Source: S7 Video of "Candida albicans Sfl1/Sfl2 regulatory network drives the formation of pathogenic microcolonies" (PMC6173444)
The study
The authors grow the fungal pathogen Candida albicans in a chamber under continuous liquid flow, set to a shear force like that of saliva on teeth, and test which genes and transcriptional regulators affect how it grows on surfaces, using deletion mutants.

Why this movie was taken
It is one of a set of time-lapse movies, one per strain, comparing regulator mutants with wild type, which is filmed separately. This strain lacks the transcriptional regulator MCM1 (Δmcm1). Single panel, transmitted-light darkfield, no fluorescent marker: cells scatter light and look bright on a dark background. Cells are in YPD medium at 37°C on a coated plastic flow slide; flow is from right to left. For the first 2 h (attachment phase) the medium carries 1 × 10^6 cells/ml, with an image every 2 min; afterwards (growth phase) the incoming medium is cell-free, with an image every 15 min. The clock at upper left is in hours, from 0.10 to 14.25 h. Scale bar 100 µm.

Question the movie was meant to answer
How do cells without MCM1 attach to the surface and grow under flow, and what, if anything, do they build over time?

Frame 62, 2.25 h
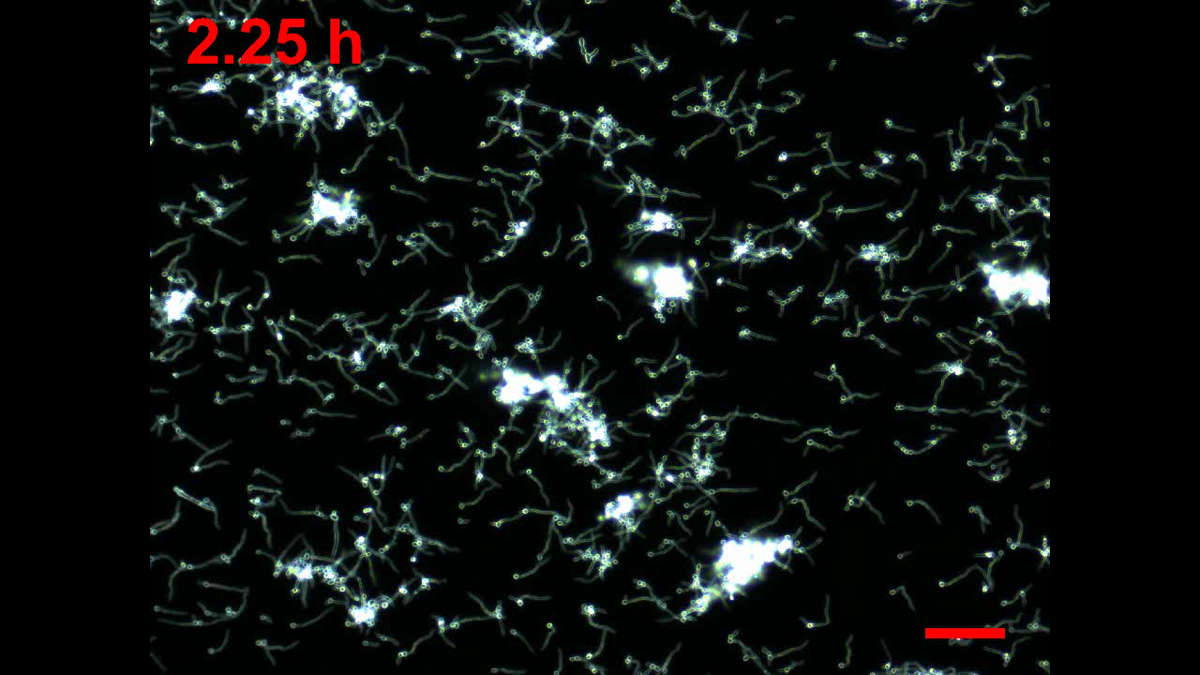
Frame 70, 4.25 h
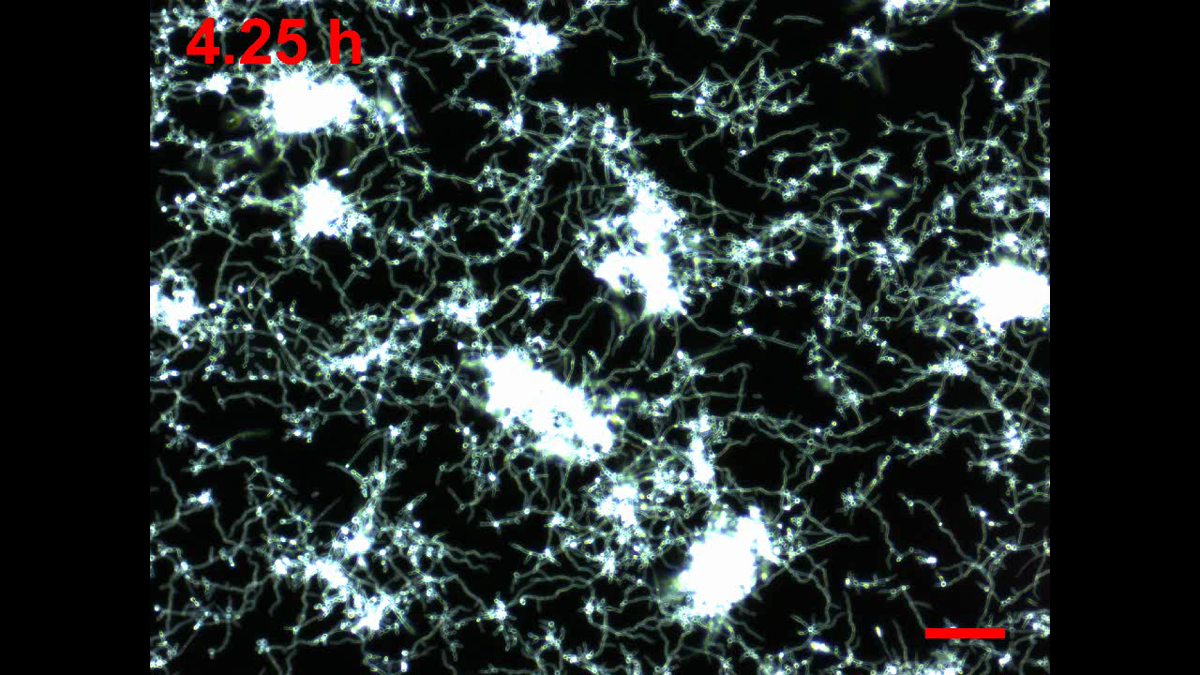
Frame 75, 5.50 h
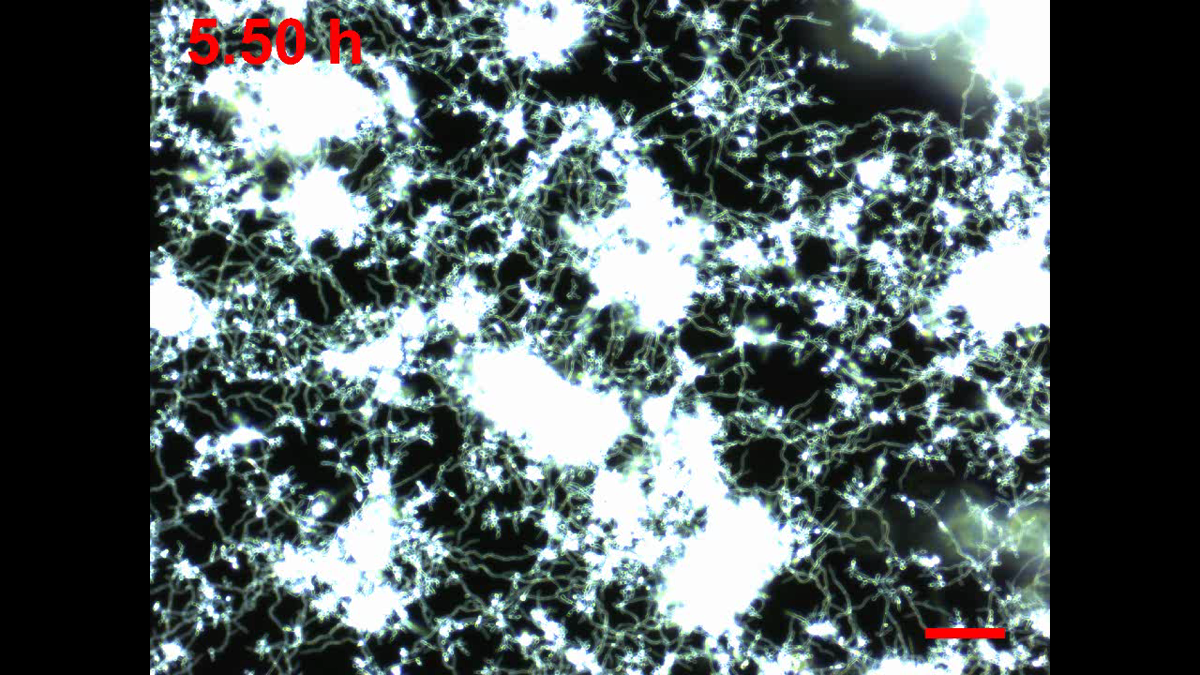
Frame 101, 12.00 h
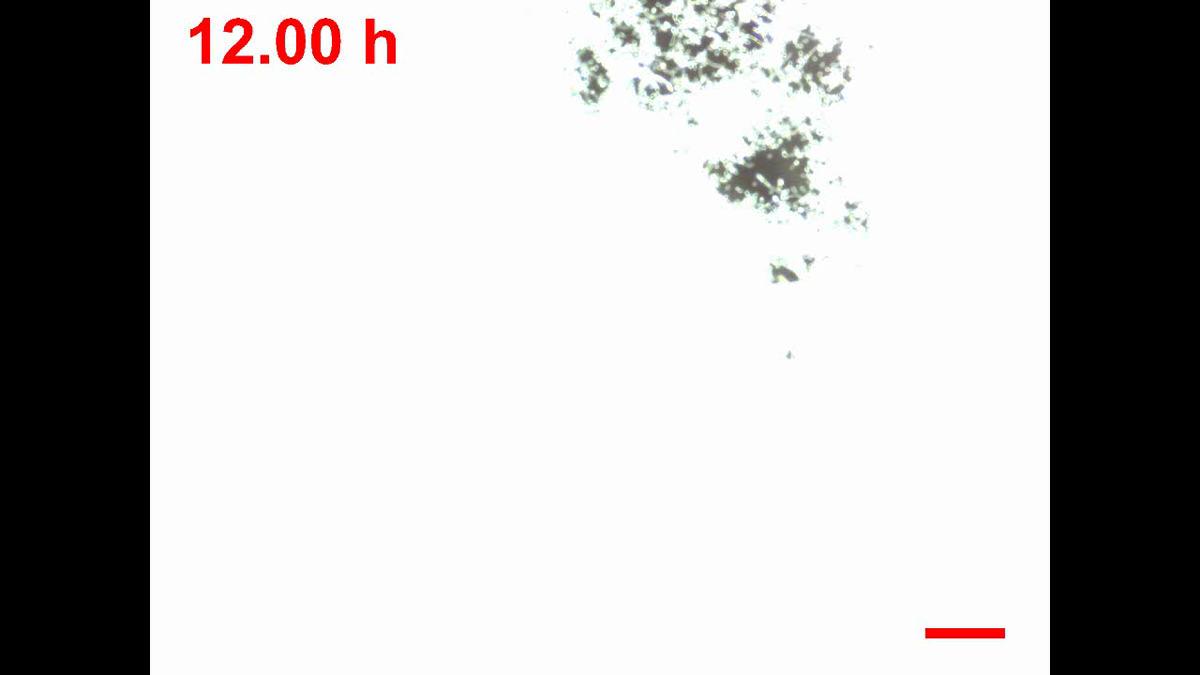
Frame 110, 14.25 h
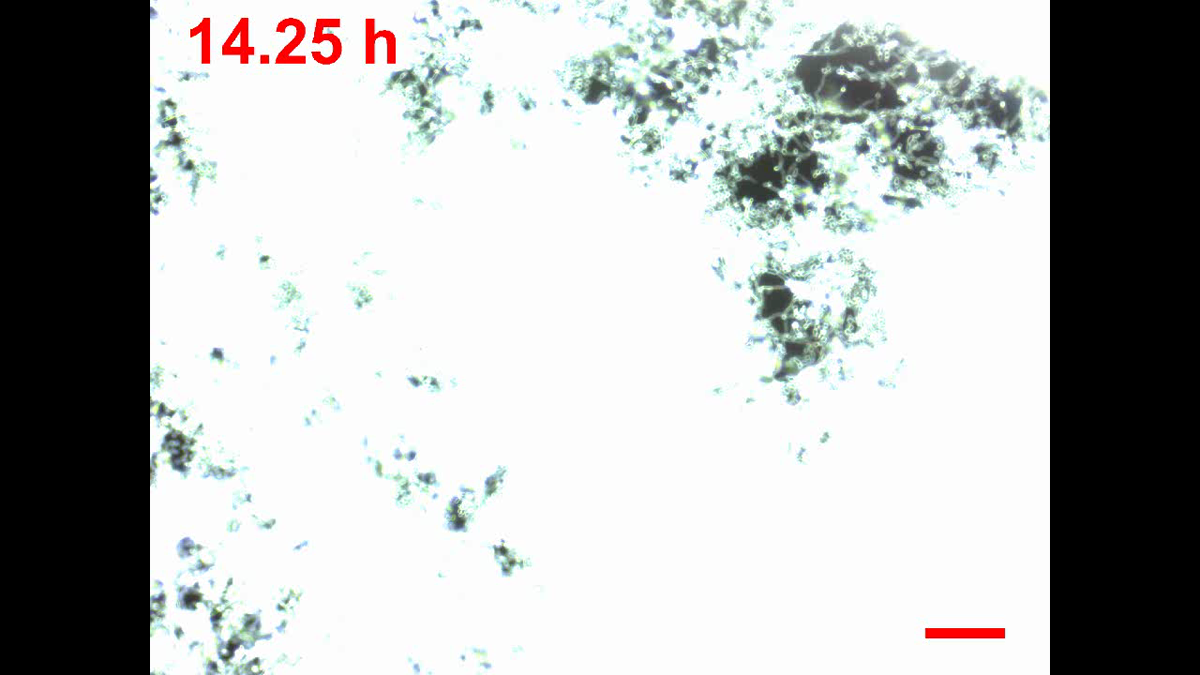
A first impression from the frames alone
Dense cover opens and recloses repeatedly, at roughly two-hour spacing. Seen, with the notes: small gaps at 9.75 h close by 10.00 h; a wide opening at 12.00 h is hidden by 12.50 h; many gaps at 13.75 h are nearly covered by 14.50 h; some reopen at 15.50 h. The onsets are 2.25, 1.75 and 1.75 h apart. Established: budding and tip growth could hardly close such openings within 15-30 min. Inference: a loosely tethered upper layer may build up drag, slip or tear, and then resettle, like a relaxation cycle. A few onsets cannot prove periodicity, and pump or medium events could give similar timing.

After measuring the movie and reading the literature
Overgrown yeast film repeatedly bares its old base
In one movie, after a thick yeast film had turned the picture completely white, dark windows reappeared, and in three of the four separate openings part of the window matched the bottom layer laid down hours earlier, suggesting that only the material above had changed; what removed it is unknown and there is no proven rhythm.

Two cautions come first. Nobody can see material leave in this movie: once the Δmcm1 film fills the field, all pixels sit at the camera ceiling, and there is no depth image, replicate or pump, lamp or focus log. And the two-hour rhythm is not established: four onsets chosen by eye, a rebound at 16.00 h that breaks the spacing, then over four silent hours.

The openings themselves are real. From a wholly white field, dark windows appear at 9.75 h (0.23% of the field), 12.00 h (3.7%), 13.75 h (24.6%) and 15.50 h (7.2%), and the field whitens again after each.

What lies in the windows? I compared them with seven frames of the early lawn, 3.25-6.25 h, allowing three pixels of shift. The upper-right window matches 7 of 7 at 13.75 h, 6 of 7 at 15.50 h and 5 of 7 at 16.00 h; upper middle at 12.00 h matches 4 of 7; lower left at 13.75 h matches 6 of 7. None of the ten control images matched in these areas. So in part of three of four openings (the fourth is too small to test) the lawn laid down in the first hours is still there, in place. This holds for 5 of 14 areas tested; the rest are too weak, and 16.75 h fails. Elsewhere, loss of the whole depth is not excluded.

What changed is therefore probably above the lawn. Defocused bright masses had drifted over the upper right since about 5 h. At 14.50-15.25 h only blurred pale spots remain where sharp windows are seen again at 15.50 h. In-place filling at 13.75-14.25 h looks like ordinary overgrowth. Slipping and re-settling were not seen.

The main rival is optical. A small fall in light, or refocusing, would also bring clipped places back and show the same lawn. At 12.00 h the order argues against a uniform fall: none of the last-closed pixels re-open, while 5% of the first-closed do. At 13.75 h the order fits one (39% versus 20%). A bubble is possible too: one appears to cross the Δsfl1 movie.

Of two comparable mutants, Δrca1 re-opens by under 1% of the field and Δtye7 not at all, so no claim about MCM1 is made. The paper shows Δmcm1 under flow at 8 h and describes high adhesion and dense growth. A firm base beneath looser upper layers is known from Chlorella and bacteria, and continuous detachment from Candida. What remains is an incremental fungal case, to be settled by lower exposure and event logs.

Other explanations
1. Bubble or pump/medium pulse as trigger (about 40%, compatible with the leading account). For: a sharp-edged, bubble-like object crosses Δsfl1 at 15.50 h in one frame. Against: hyphae there look unchanged afterwards, and no bubble edge is seen in Δmcm1 when white, though clipping could hide one.
2. Lamp, exposure or focus change with no loss of material (about 15%). For: under clipping a small fall in light re-opens dim places and would show the same old base, so the registration does not exclude it; changes are abrupt; floor and tint differ (floor about 95 at 12.00, 44 at 13.75, 70-83 at 15.50 h); the blurred spots could be defocus. Against: a uniform fall should first re-open the last-closing places, yet at 12.00 h 0% of the latest-closing and 5.0% of the earliest-closing pixels re-open. Counter-evidence: at 13.75 h the latest-closing re-open more (39% vs 20%), as a gain fall would give.
3. Tethered sheet that slips and re-settles in a cycle (about 8%). Against: windows register within 3 px, 16.00 h rebound, silence after 17.5 h. A sheet moving above the fixed lawn is not directly excluded.
4. Whole-depth detachment and recolonisation (about 8%). Against where the old lawn is matched; not excluded in the unmatched areas.
5. Repeated or spliced frames (<2%): regular clock, gradual change.

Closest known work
Nearest in mechanism: PMC7889892 (opened by passages). Chlorella biofilms grown at low shear have a strong basal layer and looser upper ones; after an imposed erosion test only the deepest layers remain. It cites the same for bacteria. Same: upper loss above a firm base. Differs: alga, imposed shear steps; here recurrent, unprovoked as far as known, in a fungus.
Nearest in organism and set-up: PMC5715965 (opened by passages): C. albicans under laminar flow undergoes continuous detachment and seeding; out-of-focus cells contribute nearly the same light in darkfield. Differs: no discrete re-exposure of an old base.
PMC6707306 (opened by passages): dispersion rates at 23 °C; Δsfl1 gave wholly white images by 18 h; 37 °C growth was too uneven to quantify. Differs: no re-opening found.
PMC2647545 (opened by passages): abrupt lifting of an entire early C. albicans biofilm. Differs: whole-depth, no retained base.
PMC6106089 (opened by passages): dispersed yeast come from topmost hyphal layers. Differs: yeast release, not patches.
Left as new: recurrent, irregular re-exposure of a several-hour-old lawn in one Δmcm1 movie. Searches found no fungal match.

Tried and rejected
Two-hour rhythm: not established. Uniform gain fall: disfavoured at 12.00 h, but 13.75 h fits it (39% latest-closing vs 20% earliest-closing re-open). Additive-versus-multiplicative grey-level fits: ambiguous, since slopes also fall in ordinary growth. First registrations: weak unmasked; masked with a wide shift search, upper right at 13.75 h clear, 12.00 h and lower left not; repeated with a 3 px limit, empirical p, more controls and a positive control. Best-of-seven values across several areas are selected, so only areas with at least 4 of 7 hits are counted.

